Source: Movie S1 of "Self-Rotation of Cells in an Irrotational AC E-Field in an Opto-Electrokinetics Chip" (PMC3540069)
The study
The authors put mouse cells in a thin chamber between a light-sensitive amorphous silicon layer and a transparent conductive glass. An AC voltage is applied across the chamber; where light is projected on the silicon, a local non-uniform electric field forms and can exert dielectrophoretic force on cells. They vary voltage and frequency and record how different cell types respond.

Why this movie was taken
It shows two cell types together around one light spot. Labels in the opening frame mark melan-a cells (immortalized mouse melanocytes, about 10 µm) and lymphocytes (about 5 µm). The bright yellow disc is the projected light spot, 30 µm across, usable as a scale. Settings: 20 Vpp, 40 kHz, sucrose/water medium (0.2 M sucrose), with no net fluid flow in the chamber according to the paper. Single-panel transmitted-light microscopy (40x objective); no fluorescent markers are described. No clock is printed, and the real frame interval of this movie is not stated. Many of the 586 frames are duplicates.

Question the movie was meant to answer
How do melan-a cells and lymphocytes behave around the light spot under this field, and do the two types differ?

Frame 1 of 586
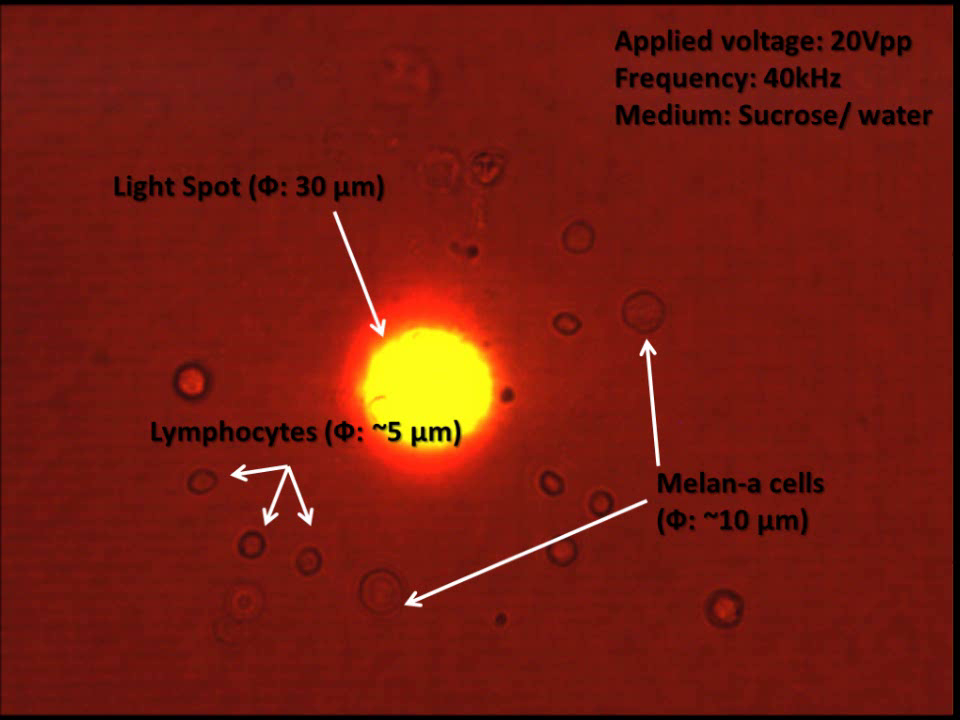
The system is a mixed suspension of living mouse cells, each a conductive cytoplasm wrapped in a thin, insulating membrane. In low-conductivity sucrose, which supplies osmotic support but few ions, an AC field charges that membrane and polarizes the cell. Where light makes the silicon conductive, the field becomes non-uniform. A cell more polarizable than the medium is drawn toward strong field, and a less polarizable one is pushed away. At tens of kilohertz the response depends heavily on membrane capacitance, folding and leakiness as well as radius. Dielectrophoretic force scales with cell volume, so a melan-a cell twice a lymphocyte's diameter could feel roughly eight times the force at equal polarizability, although drag also rises. Pigment granules or other internal asymmetry might add differences, including in how a cell orients or turns.

At this point the cells lie scattered around the spot, with no ring or cluster at its edge. The labelled melan-a cells are large, faint and finely textured; the lymphocytes are smaller and dark-rimmed. Both are rounded, as expected in suspension, and their intact outlines give no sign of lysis, though they do not prove viability. Several unlabelled cells and small dark particles cannot be assigned confidently. A single frame cannot show whether the cells are already responding to the field.

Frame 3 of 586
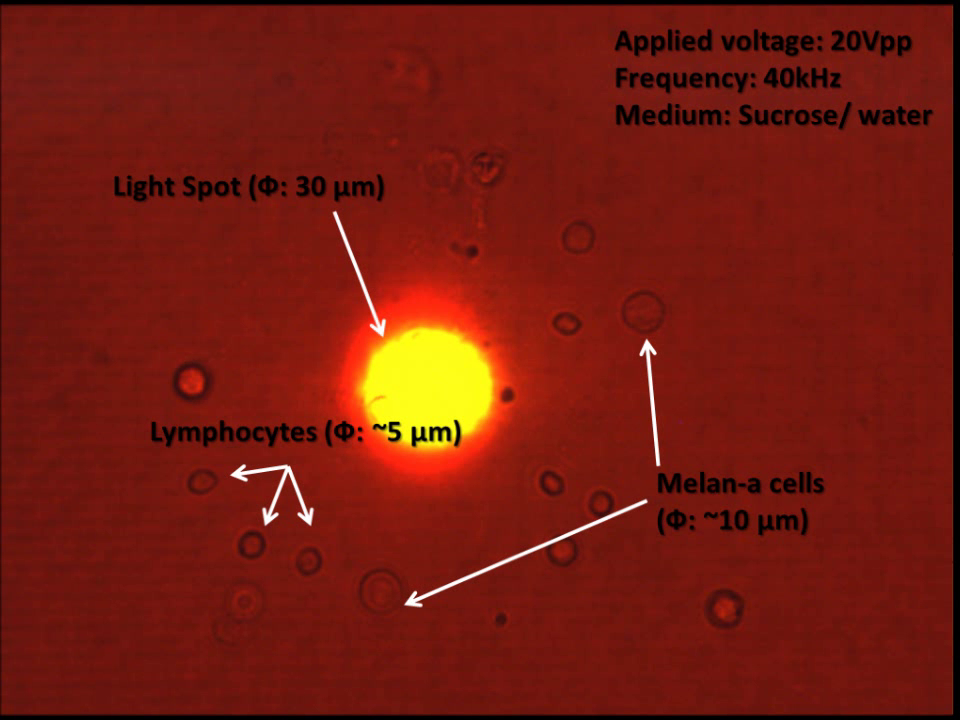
The cells cannot be judged for any response here, because the annotated opening is a held still and no biological time passes between these frames. The labelled melan-a cells, the lymphocytes and the unassigned cells are the same in every detail: position, outline, tilt and internal texture. This stillness is therefore no evidence of electrical indifference, weak dielectrophoretic force or adhesion to the chamber floor.

Membrane charging should take far less time than a video frame and leaves no mark in transmitted light, so the cells could already be polarized, moving or turning when this picture was taken. The arrangement serves only as the baseline for judging later movement or turning.

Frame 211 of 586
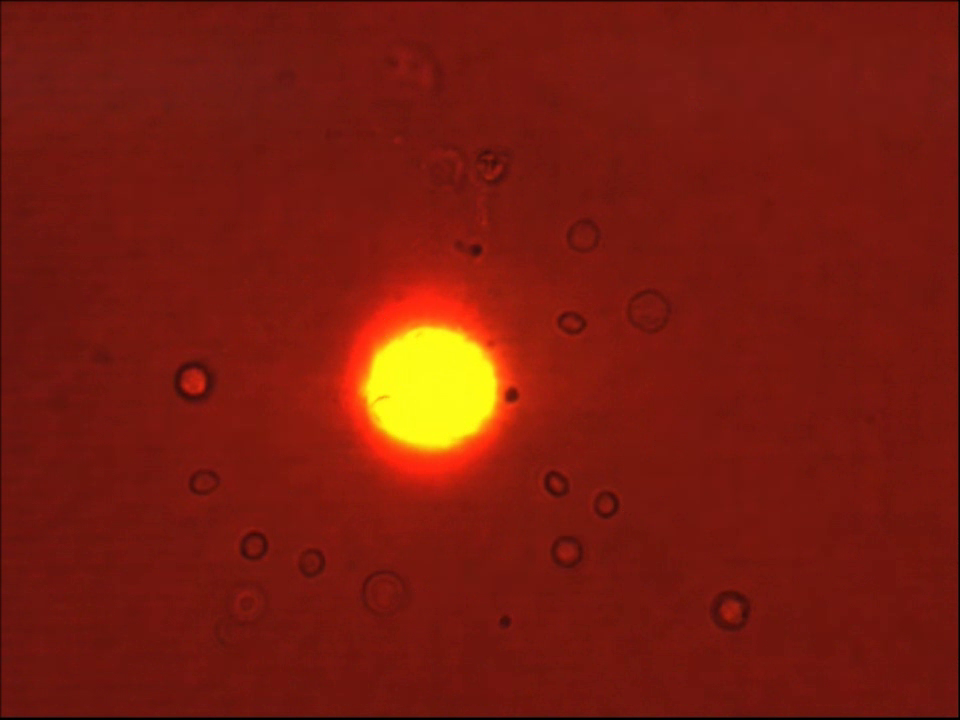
The melan-a cells and lymphocytes are still at their starting state: the labels have gone, but each cell has the same place, tilt and interior as in the annotated still. The slight, uniform change in framing comes with the loss of the annotation. The many frames that went by therefore hold no elapsed biological time, and the unchanged cells say nothing about the strength of dielectrophoretic force, a crossover frequency or floor adhesion.

As a baseline, the labelled lymphocytes lie about 50–60 µm from the spot's centre and the two labelled melan-a cells about 52 and 56 µm, while a few smaller oval cells sit nearer, at about 40 µm. The spot and the zone just outside its edge hold no mobile-looking cells. Outlines are intact, with no sign of gross swelling or lysis. Whether the cells turn in place cannot be read from one picture; the oval lymphocyte beside one melan-a cell and the faint interior texture of the melan-a cells are the features that would show it.

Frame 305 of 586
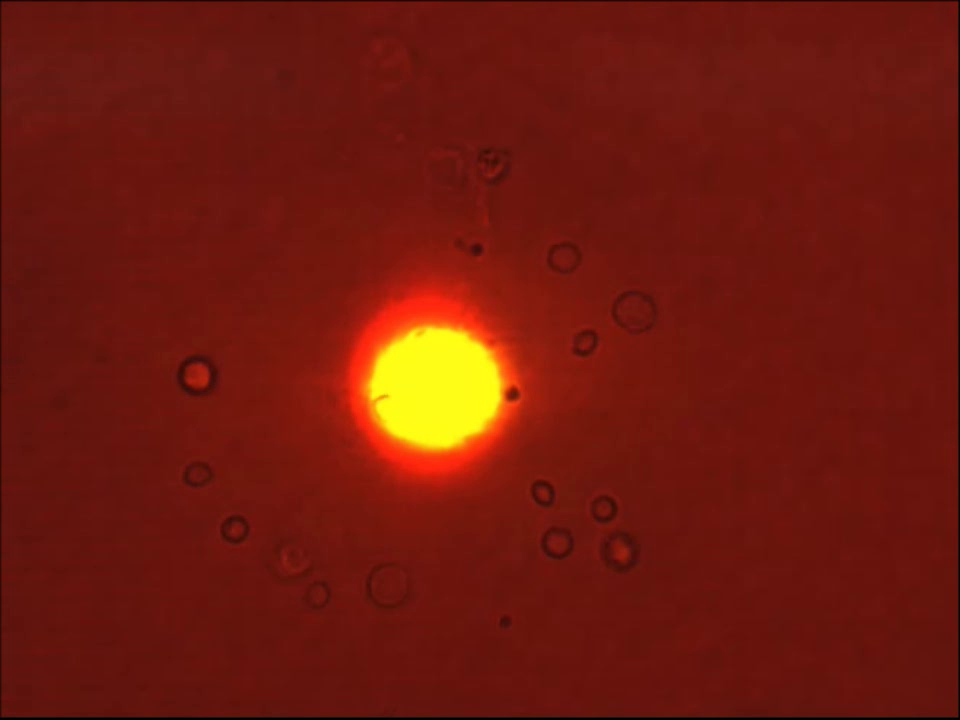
Both cell types are turning in place, so the field exerts torque on melan-a cells as well as lymphocytes. The oval lymphocyte beside one melan-a cell changes its tilt almost every frame while nearly holding its distance. The three labelled lymphocytes repeat their appearance about every 5–6.5 frames. The two labelled melan-a cells repeat their faint interior and slightly uneven outline about every 2.7 and 3.9 frames, clearly in the first fifty or so frames and less distinctly afterwards. A second oval cell rocks about 15° either side of one tilt every 2–3 frames. A bright round cell and cells stuck near the spot show no such rhythm, so this is not an illumination effect. Sampling is too coarse to give true rate or direction. In related chips, cells self-rotate in a linearly polarized AC field about an axis perpendicular to the field lines [PMC9229272]; here that would probably mean rolling about an axis in the plane of the chip.

Translation is uneven. An unlabelled, bright-centred cell travels about 30 µm toward the spot, mostly in the second half of the interval, while the labelled cells shift about 6 µm or less. Positive dielectrophoresis, attraction to the small cells ahead of it or local flow could carry it. A faint, out-of-focus cell also closes in, as the lymphocyte beside it moves outward. Stuck particles argue against camera drift, and no cell enters the spot.

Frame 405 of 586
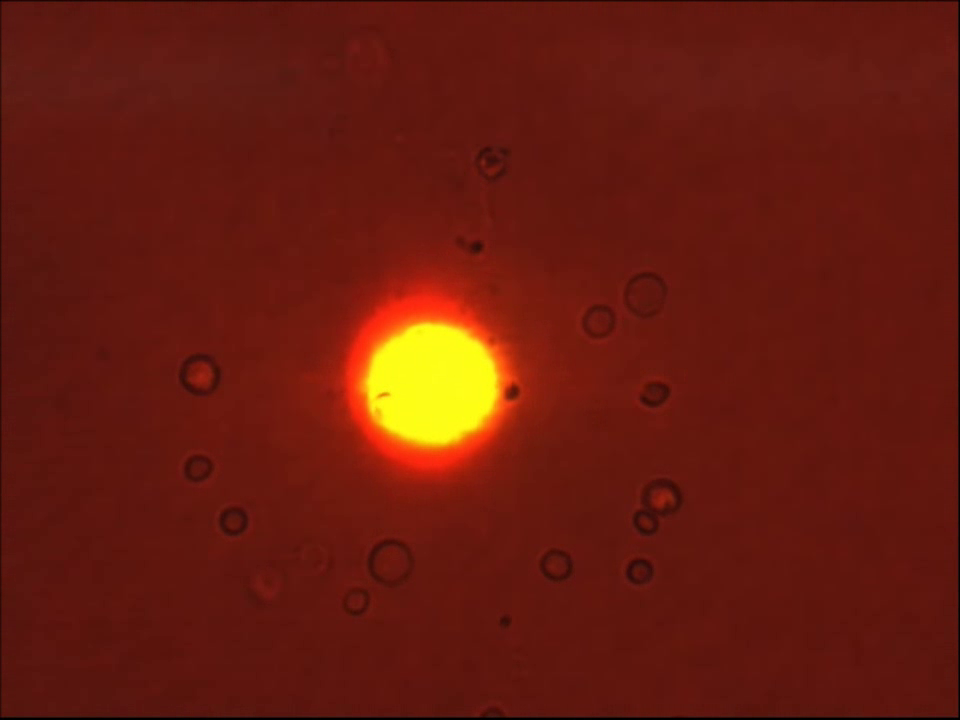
The cells now collide and tumble around one another, the main event of this interval. The incoming bright-centred cell reaches a round lymphocyte-sized cell, and the two overlap and change sides several times within tens of frames; the neighbouring oval cell is then caught up too, and the three repeatedly touch, overlap and part. Their brightness and sharpness change as they cross, so they probably roll over each other at different heights. Attraction between induced dipoles could bring them together, and the flow around each spinning cell could help swing its partner.

The two small cells leave this encounter about 15–25 µm farther from the spot, so cell–cell coupling probably contributes to that shift and it cannot be read simply as repulsion by the field. The oval lymphocyte beside the melan-a cell also moves outward by about 15 µm without such a collision, still cycling through tilts. That is compatible with negative dielectrophoresis, though flow could also move it. The bright-centred cell, in contrast, ends nearer the spot.

The labelled melan-a cells end about 4 µm farther out and 5 µm farther in, the first after an excursion of about 9 µm outward and partly back. Their turning is not clearly resolved here, whereas one labelled lymphocyte keeps its repeat of roughly 5–6 frames. The bright-centred cell's off-centre contents rearrange gradually, consistent with slower rotation.

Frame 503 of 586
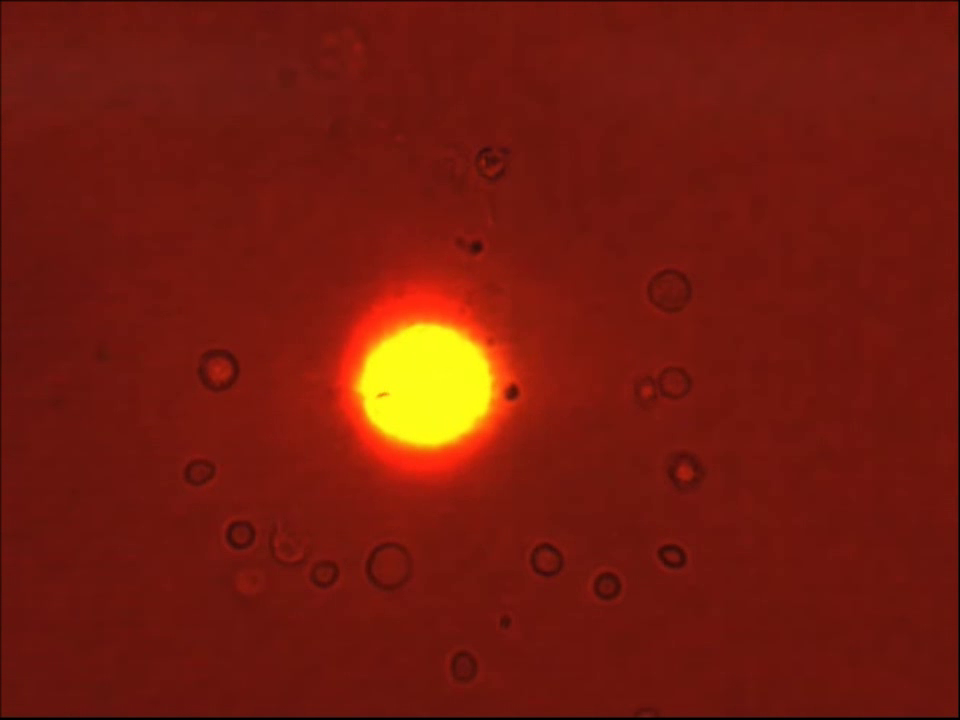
Spinning cells pass over one another, and a lymphocyte does so with a melan-a cell. The labelled lymphocyte nearest the melan-a cell on the far side of the spot comes into contact with it, crosses its outline within about eight frames and emerges on its spot-facing side. The lymphocyte brightens and blurs as it crosses, so it probably rolls over or under the larger cell. The melan-a cell is pushed about 4–5 µm outward and later drifts back, so its nearly unchanged endpoint hides a push and recovery; a cell firmly stuck to the floor would not do this.

Beside the other melan-a cell, a round cell and the oval lymphocyte-like cell meet and exchange sides repeatedly, with contacts and overlaps recurring over several tens of frames. This resembles a loosely bound, tumbling pair, held by dipole attraction or by the flows their spins drive.

Both labelled melan-a cells again show repeating interiors, about every 2.7 and 3.8 frames, while two labelled lymphocytes repeat about every 5–6.5 frames. Melan-a cells therefore turn as well, though sampling does not fix true rates. The oval cell near the bright-centred one only rocks slightly about one tilt. Movement relative to the spot stays mixed: one melan-a cell ends about 6 µm farther out, and a cell entering from far away approaches by roughly 12 µm. No cell is collected.

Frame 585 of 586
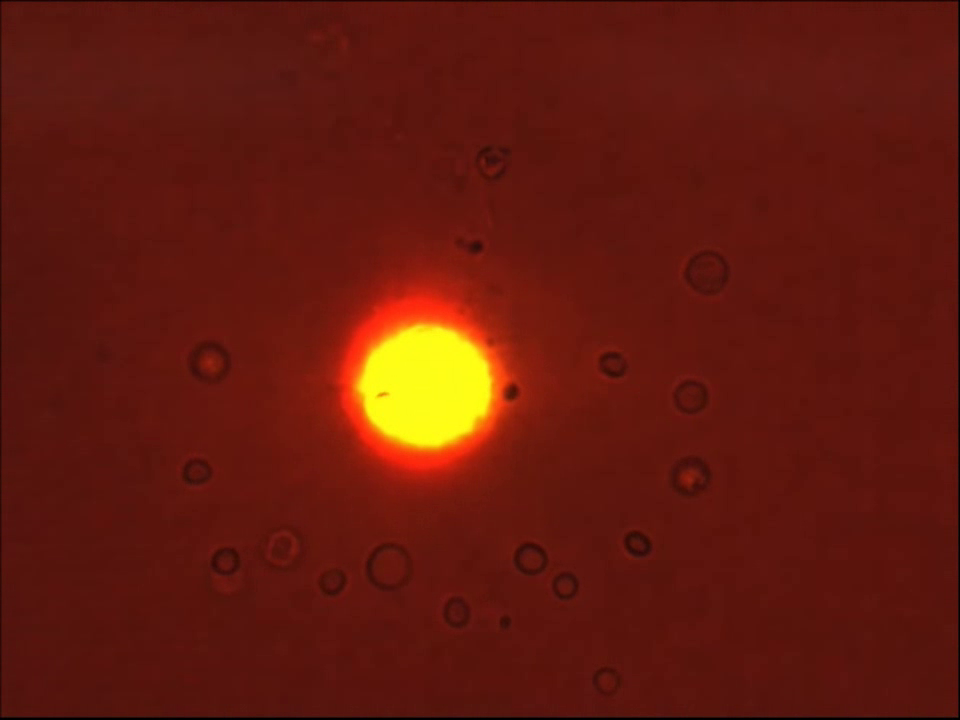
Torque still acts on both cell types as the movie closes. One labelled melan-a cell keeps its place to within about 1 µm, yet its interior repeats about every 3.8 frames, its clearest rhythm so far. It is therefore spinning in place rather than adhering firmly to the floor. The other melan-a cell moves about 9 µm outward, and its turning is less regular here. Two labelled lymphocytes still repeat about every 5–6.5 frames.

The round and oval cells overlap and change sides again early in the interval, then separate. The oval one, now alone, comes about 8 µm inward while its long axis swings between opposite tilts from frame to frame, so pair contact is not required for the torque. The neighbouring oval cell rocks only about 15° either side of one tilt. It may turn about an axis close to its long axis, which would hide most of the rotation, so its steady tilt does not mean that it feels no torque.

Several small cells, including the newcomer, come 6–13 µm inward, while one labelled lymphocyte moves about 6 µm outward as it partly overlaps a blurred, out-of-focus cell. Neither type collects at the spot, so size-based attraction or repulsion is not established. The bright-centred cell's contents again change arrangement, consistent with slow rotation.

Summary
Each cell is conductive cytoplasm inside an insulating membrane, so the AC field polarizes it. A field gradient can then push the cell. In related chips, cells with suitable dielectric properties also self-rotate in a linearly polarized field, about an axis perpendicular to the field lines [PMC9229272]. Everything up to frame 211 is one held image; live recording starts there.

From the start of live recording, lymphocytes and labelled melan-a cells both turn in place. By frame 305 an unlabelled bright-centred cell had moved about 30 µm inward. It then met two smaller cells and the three tumbled around one another, the small cells ending 15–25 µm farther out. Around frames 417–424 a lymphocyte crossed over or under a melan-a cell and pushed it a few micrometres aside. A round and an oval cell exchanged sides repeatedly before separating after about frame 520. Outlines stayed intact and no mobile cell collected at the spot. Dark particles stayed put, arguing against camera drift.

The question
Both types rotate. One labelled melan-a cell repeats its interior about every 3.8 frames and the other about every 2.7 when resolved; the rhythm was lost in part of the movie. Two labelled lymphocytes repeat about every 5–6.5 frames for much of the recording and the third did so at the start, but some unlabelled lymphocyte-sized cells repeat in 2.5–3 frames, so no rate difference between types is established. Sparse sampling hides true speed and direction. A bright round cell and stuck cells show no fast rhythm, so not every cell spins detectably. Related work reports self-rotation of Melan-A cells and lymphocytes in a homogeneous AC field [PMC6187528].

Translation does not separate the types. From frame 211 to 585 one melan-a cell ends about 16 µm farther from the spot and the other about 6 µm nearer. One labelled lymphocyte ends about 7 µm farther out; the others change their distance little overall, although one of them crossed the melan-a cell. Neither type is trapped or cleared.

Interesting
First, mobile cells may have a preferred standoff. At frame 585 many lie roughly 43–65 µm from the spot's centre, and a cell arriving from far away comes inward to that range. The authors' companion recording of white blood cells is described as negative dielectrophoresis at 50 kHz and trapping at 200 kHz, so exclusion at 40 kHz is plausible. Many cells began there, so confidence is low. Tracking cells and tracer beads with light on and off, across frequencies, would test it.

Second, similar oval cells differ: one swings through opposite tilts while another rocks only about 15° around one tilt. The second may spin about its long axis rather than feel less torque. The difference is clear, the cause unknown. Nuclear and membrane dyes with high-speed imaging in depth would show each axis.

Third, spinning cells tumble over each other and later part, suggesting reversible dipole or flow coupling rather than lasting adhesion. Confidence is moderate: exchanges recur in several pairs, but the force is not seen. Varying voltage and cell density would separate coupling from chance encounters.

